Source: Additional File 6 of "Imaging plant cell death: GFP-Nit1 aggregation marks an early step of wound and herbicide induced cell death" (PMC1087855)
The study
The authors use confocal time-lapse imaging of GFP-tagged markers in living Arabidopsis seedlings to follow how cells and their compartments respond to mechanical wounding or to benzonitrile herbicides.

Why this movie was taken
It is part of the herbicide experiments, a chemical treatment without a wound, for comparison with wounded cells. A seedling of the nuclear marker line N7 (GFP fused to part of an ankyrin-repeat protein; green, labels nuclei) was mounted in agarose. Chloroxynil was added to a final 500 µM and imaging of the hypocotyl-root junction was then started. Red is propidium iodide, a dye largely kept out of living cells, used to monitor plasma membrane integrity; chloroplast autofluorescence is collected in the same red channel. Single panel. Z-series were collected every 2 min; the frames are probably projections of these, but this is not stated for this movie. No clock or scale bar is visible in the frames supplied.

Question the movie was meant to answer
What happens to the nuclei, the GFP label, propidium iodide staining and the cells after chloroxynil is added, and when?

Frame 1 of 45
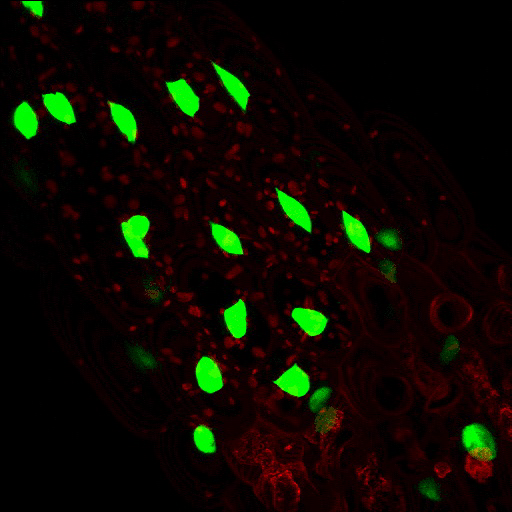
Epidermal and cortical cells at the hypocotyl-root junction are mostly vacuole, with cytoplasm, chloroplasts and nucleus confined to a thin peripheral layer and the strands crossing the vacuole. The N7 fusion fills compact nuclei, many of them spindle-shaped or angular. Spindle shape is normal for differentiated epidermal cells and seems to depend mainly on nuclear-envelope proteins, since isolated nuclei keep it when actin and microtubules are broken down (PMC8222917); squeezing between vacuole and wall may add the angles. Several dimmer, blurred nuclei probably lie deeper or carry less reporter. The brightest are saturated, so a modest loss of GFP could go unnoticed.

The close relatives bromoxynil and ioxynil uncouple mitochondria and inhibit chloroplasts, but chloroxynil itself is little studied (PMC4538370). It probably acts alike, so the test is what energy failure and acidification do to the nuclei, and whether the plasma membrane holds.

At this first time point most hypocotyl cells appear intact: their nuclei retain GFP and show no strong propidium iodide, although a faint stain would be masked under such bright GFP. The small bodies scattered around them are autofluorescent chloroplasts. Toward the root, where chloroplasts thin out, the dye outlines walls and ring-like profiles, probably root hairs, and marks irregular masses, perhaps dead cells or debris. A few dim nuclei there overlap red signal, which could be dye entry or superimposed layers. With imaging only just begun, this damage may predate the herbicide.

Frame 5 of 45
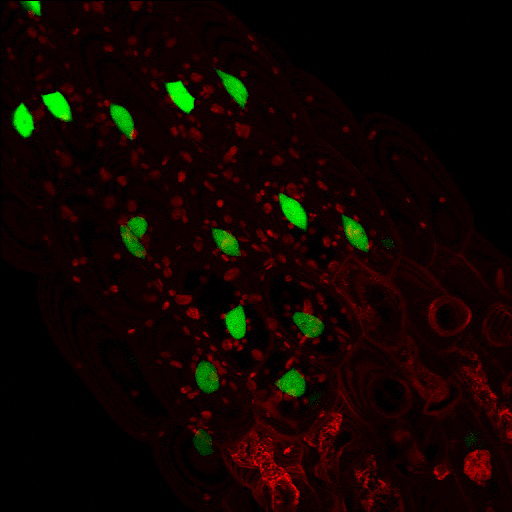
The nuclei lose GFP fluorescence from the first two minutes of imaging and are clearly dimmer by about 8 minutes, while most hypocotyl cells still exclude propidium iodide. The dim nuclei fade almost to nothing first. The brighter ones near the root then dim, while several higher in the hypocotyl still look partly saturated, so their loss may be hidden. This gradient could reflect faster herbicide entry near the root or simply less reporter there.

Cytosolic acidification by the uncoupler could explain the fading, because protons pass freely through nuclear pores and low pH quenches GFP. No cytoplasmic haze appears, so leakage of the fusion lacks support, although diluted protein could escape detection. Degradation and bleaching also remain possible.

Cytoplasmic movement probably stops in the same minutes. About a fifth of chloroplasts lose their place between the first two frames, but more than nine in ten hold it from the third, which fits a companion chloroxynil movie of ER-labelled hypocotyl cells described as losing streaming by 4 minutes.

The nuclei stay in place. Some spindle tips shorten and corners soften, perhaps as the nuclei relax, though dimming can also trim faint tips. Small dark spots, probably nucleoli, emerge as saturation falls. Near the root, already stained masses take up more dye, suggesting local membrane failure or continued staining of dead cells.

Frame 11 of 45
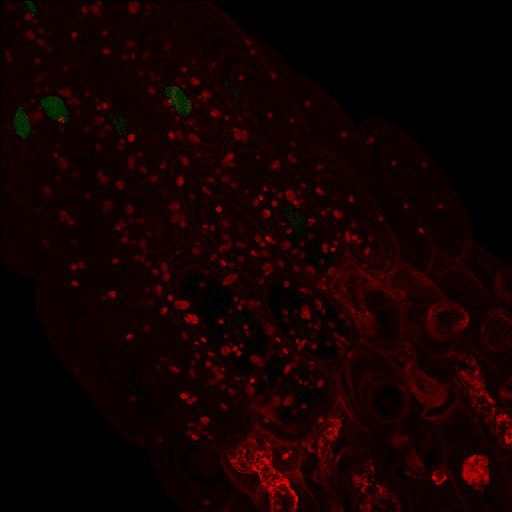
The nuclei lose almost all N7 fluorescence in roughly 12 minutes, yet hypocotyl cells still show no propidium iodide-filled nuclei, so the GFP signal fails before any detectable plasma-membrane breach. Fading is steady and sweeps up from the root: nuclei there vanish first, while a few higher in the hypocotyl remain faintly visible. Saturation hides how bright the nuclei were at the start, but the rate does not depend on that: once below saturation, the signal halves about every 2.5 minutes near the root and every 4 minutes in the uppermost nuclei. Reporter level alone therefore does not explain the gradient, and uniform bleaching fits it poorly. Earlier or stronger herbicide action, or weaker pH buffering, near the root is plausible.

Acid quenching by the uncoupler remains the leading guess. Aequorea GFP is quenched reversibly between pH 7 and 5, but anoxia lowers plant cytosol only to about 6.8 to 7 (PMC1475855), so near-total loss would need deeper acidification. Degradation is not excluded, and a faint cytoplasmic haze could be missed beneath the red signal.

The upper nuclei keep much the same outline while they dim, with no sign of the strong contraction seen in a wounded cell of the companion movie. Many chloroplasts become rounder and more sharply defined without enlarging, so reorientation or slight contraction fits better than swelling; nearly all hold position. Vanished GFP therefore does not show that the nuclei themselves are gone.

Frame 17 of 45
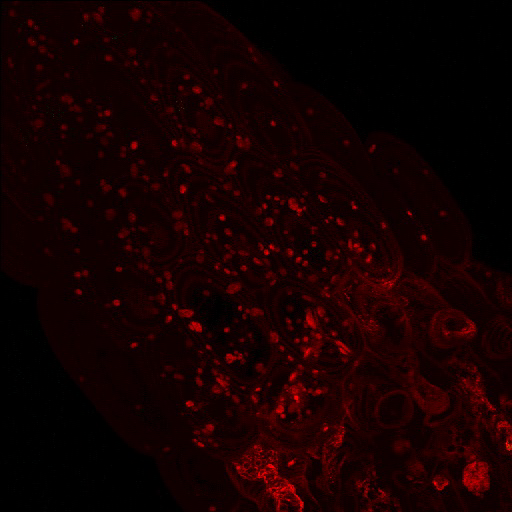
The last upper hypocotyl nuclei lose their N7 signal, roughly half an hour after the first frame, completing the loss that began near the root. They dim in place without a visible cytoplasmic haze. Acid quenching still fits, though only recovery of the signal at restored pH could separate it from degradation.

The cells now begin to lose internal order, starting near the root, where GFP disappeared first. In two neighbouring cells just above the root, chloroplasts scattered around dark, vacuole-filled interiors gather into clumps, most obviously over the last few minutes, and a diffuse red haze appears between them. Failing actin and collapsing vacuolar strands, or tonoplast failure, probably let the cytoplasm draw together. The haze may be the first propidium iodide entering, but crowded, out-of-focus chloroplasts could look similar. Already stained root masses do not brighten, so general dye accumulation is unlikely.

Farther up, chloroplasts largely keep their arrangement and no nuclei stain, so GFP loss there still precedes detectable membrane failure.

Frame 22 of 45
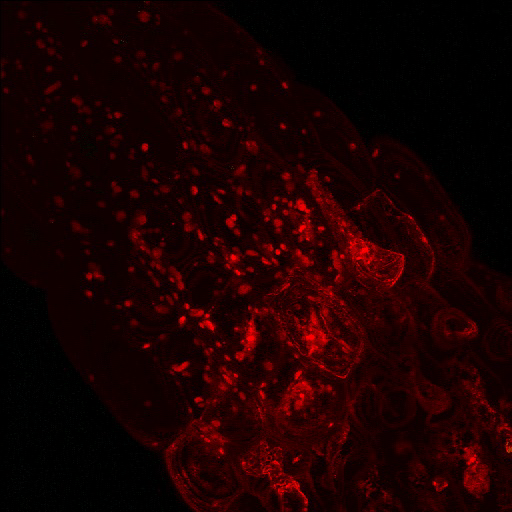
Individual cells at the hypocotyl-root junction now lose plasma-membrane integrity and probably turgor, about 35 to 42 minutes after the first frame and well after their N7 signal faded. In the epidermal cell at the flank, chloroplasts first draw into a clump. Within a few minutes propidium iodide spreads through its contents and outlines the cell, and its rounded lower end then caves inward. An adjacent cell, one at the opposite flank and a clumped cell between them also gain stained outlines, each at its own time, suggesting separate failures rather than a smooth front. Propidium iodide also binds walls, so an outline alone may partly show dye spreading through the apoplast; outline plus internal haze is stronger evidence of a breach.

This order supports cytoplasmic collapse preceding the breach and strengthens the earlier reading of the haze as dye entry. ATP depletion and tonoplast failure are plausible causes. The hypocotyl shifts toward the nearly stationary root, consistent with tissue shrinking as cells deflate.

No distinct nucleus stains, but the red signal, chloroplast clumps included, is now concentrated where N7 nuclei stood, so the cytoplasm may be drawing in around them. Upper hypocotyl cells still exclude the dye despite having lost GFP.

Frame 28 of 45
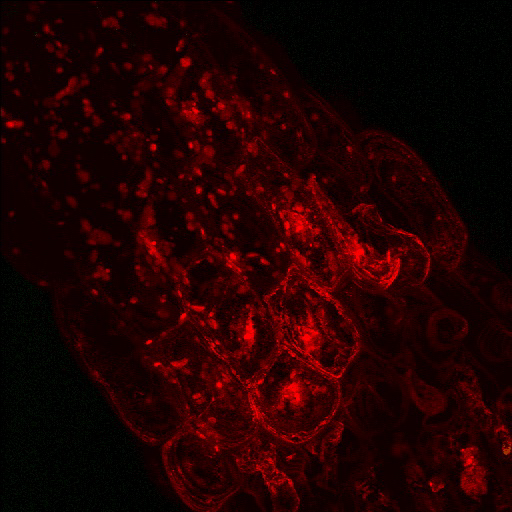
Cell failure spreads around the junction and up the hypocotyl between about 42 and 54 minutes after the first frame. The clumped cells beside the earliest failures gain continuous, grainy outlines over several minutes, while their chloroplasts stay massed in the middle. Next to the collapsed flank cell, loosely grouped chloroplasts condense into a hazy clump. The large smooth epidermal cells along both flanks also turn grainy, starting at their root-facing ends. Late in the interval, cells farther up show clustering and diffuse haze, so disorganization now follows the same root-to-hypocotyl direction as the GFP loss.

Energy failure probably leaves cells unable to maintain their actin, tonoplast and plasma membrane. The flank cell's end and its neighbour's wall buckle further, supporting turgor loss.

Some clump centres are bright enough to contain a stained nucleus, but none is distinct, and N7 does not visibly recover.

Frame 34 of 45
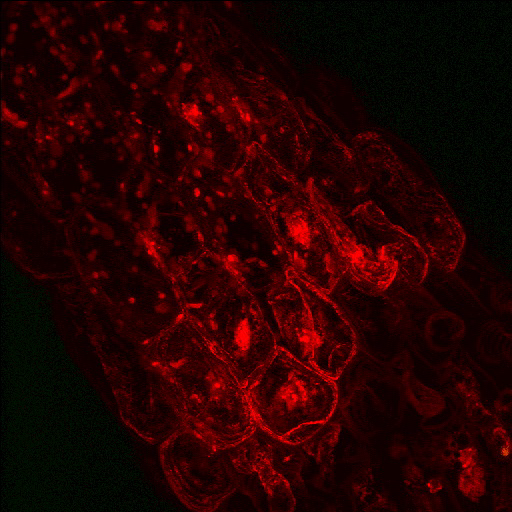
The breached cells at the junction now deflate, about 54 to 66 minutes after the first frame. In one cell a sharp fold starts at its upper corner and lengthens inward over several frames, while a dark gap opens beside its neighbour. The rounded cell below develops a similar infolding along its lower end, and the large flank cell beside the junction pulls its stained contents away from its outer surface. This is probably wall buckling as turgor is lost, although protoplasts peeling from the wall could also make such lines and gaps.

In the neighbouring cell the central clump condenses steadily into a smooth, bright spindle, and a compact body forms in a cell farther up. Allowing for tissue drift, both lie within a few pixels of a former N7 nucleus, and the spindle runs the same way as that nucleus at a similar length. They are probably nuclei binding propidium iodide, which would mean the nuclei outlast their N7 signal, although chloroplasts packed around a nucleus remain possible.

Grainy outlines and haze also extend farther up the hypocotyl and along both flanks, where chloroplasts look less distinct. Membrane failure is therefore probably still spreading, cell by cell, with some outlines reflecting wall staining. N7 does not visibly return.

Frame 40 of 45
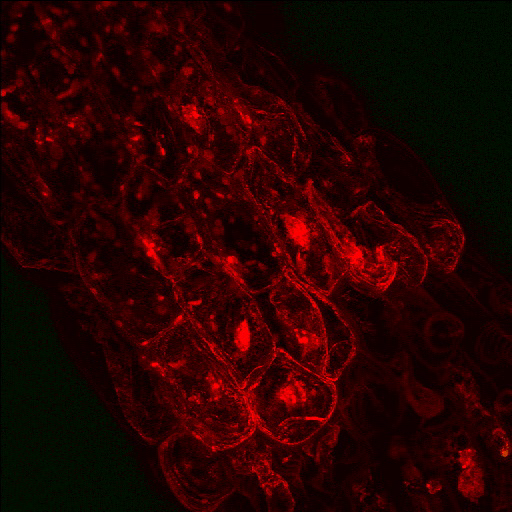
Membrane failure and deflation continue between about 66 and 78 minutes after the first frame. New grainy outlines appear around hypocotyl cells farther up, where diffuse haze builds up among the chloroplasts, as expected if energy-starved cells keep losing their membrane barrier.

Cells along both flanks crumple: one beside the early failures loses its stained contents from the upper outer part within a few minutes while folds gather at its lower end, and the opposite margin turns angular and draws inward. Turgor loss is the likely cause, although flattening cells may also leave the imaged depth.

The fold that crossed the junction cell now bows outward into a smooth line around a body holding the clumped chloroplasts, and the dark gap beside the neighbouring cell widens. It could be a shrunken protoplast that is rounding up, or a shared wall bulging into a deflated neighbour.

The bright spindle keeps its position and its outline becomes smoother, which favours a propidium iodide-stained nucleus over loose chloroplasts. Most other cells show no distinct nucleus, and N7 does not visibly return.

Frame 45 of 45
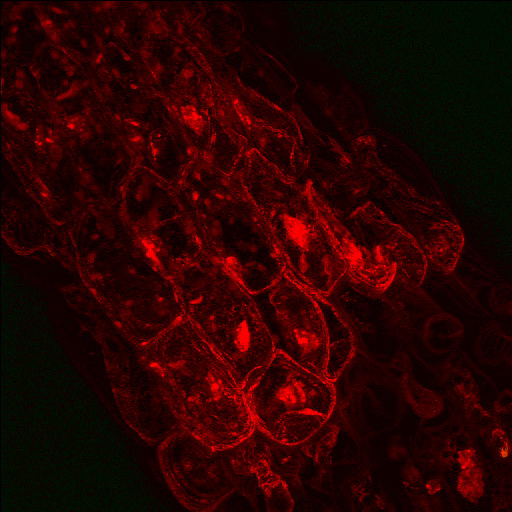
Cells farther from the junction are now failing, while those that broke down first have mostly settled, about 78 to 88 minutes after the first frame. Grainy propidium iodide outlines become more continuous around upper hypocotyl cells and along the flank, and haze fills more of the space between their chloroplasts. This fits continued membrane failure, although wall staining may contribute.

Turgor loss also reaches another cell: on one flank, a cell's straight lower margin buckles into a wavy line over a few minutes. On the opposite flank, the already collapsed epidermal cell changes abruptly in the last frame, as stained folds reappear across part of the smooth area left after its contents drew back. This is probably the slack cell layer shifting or moving back into the imaged depth, not a new failure. In the rounded junction cell, the infolded lower end sharpens into a crease.

The bright spindle and chloroplast clumps hold their places, as expected once streaming has stopped. The spindle is probably a stained nucleus, and several other clumps still lie over former nuclear positions, but no clear nuclear outline can be seen in most cells. N7 does not visibly recover, so its loss clearly precedes widespread membrane failure and collapse, but acid quenching versus degradation stays unresolved.

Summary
Hypocotyl cells spend energy to maintain pH, cytoskeleton, vacuole and membranes around a large vacuole under turgor. Chloroxynil, a benzonitrile, probably undermines this by uncoupling mitochondria and inhibiting chloroplasts, as its relatives bromoxynil and ioxynil do (PMC4538370). At the first frame, nuclei are bright with N7 and most hypocotyl cells exclude propidium iodide, although some root tissue is already stained. N7 starts fading within the first minutes, as chloroplasts stop shifting, and the loss sweeps from the root up the hypocotyl. It is nearly complete at 20 minutes and complete by about 32, with no visible cytoplasmic haze and little change in nuclear outline. Internal order then fails: chloroplasts clump near the junction from about 30 minutes. Propidium iodide enters the first cells at about 35 to 42 minutes, cell by cell, and staining spreads upward until 88 minutes. Cells buckle and crumple, probably from lost turgor. N7 does not visibly return. The sequence is loss of nuclear fluorescence, cytoplasmic collapse, then membrane breach and deflation, broadly from root to hypocotyl.

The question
The movie answers this partly. Order and timing are clear: N7 fades in place (frames 1 to 11) and is gone by about frame 17, before detectable membrane failure in the hypocotyl. Propidium iodide entry and cell collapse follow from about frames 18 to 22 and spread through frames 28 to 45. The fate of the nuclei is only partly clear. Their outlines disappear with the label, but clumps later gather over their former positions, and at least one, the spindle in frames 34 to 45, is probably a stained nucleus. The cause of GFP loss, whether acid quenching, degradation or undetected dilution, is unresolved; faint GFP beneath red signal would not show. There is no untreated control. In the companion wound movie nuclei away from the injury stay bright over a similar number of frames, which makes bleaching alone unlikely if imaging was comparable. Mounting stress cannot be excluded. Saturation hides the earliest dimming.

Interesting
Late clumps, including the spindle, lie over the drift-corrected positions of former N7 nuclei far more often than chance allows, although chloroplasts were not concentrated there before clumping. Nuclei may persist there as stained bodies or as centres around which cytoplasm collapses. I am confident of the match, less of its meaning. A far-red histone marker, with chlorophyll and propidium iodide separated spectrally, would test it.

N7 loss travels from root to hypocotyl, with a half-time of about 2.5 minutes near the root and 4 minutes higher up, and cell collapse broadly follows. Herbicide may act faster at the root, or root cells may buffer pH poorly. The gradient is clear; its cause is a guess. Local application from either end, with a ratiometric pH sensor, would separate these.

Neighbouring cells breach at different times, although N7 had already gone from all of them. Each may cross its own threshold of energy reserve or tonoplast stability. I am fairly sure of the asynchrony. ATP, actin and tonoplast markers followed in single cells could show which failure predicts dye entry.

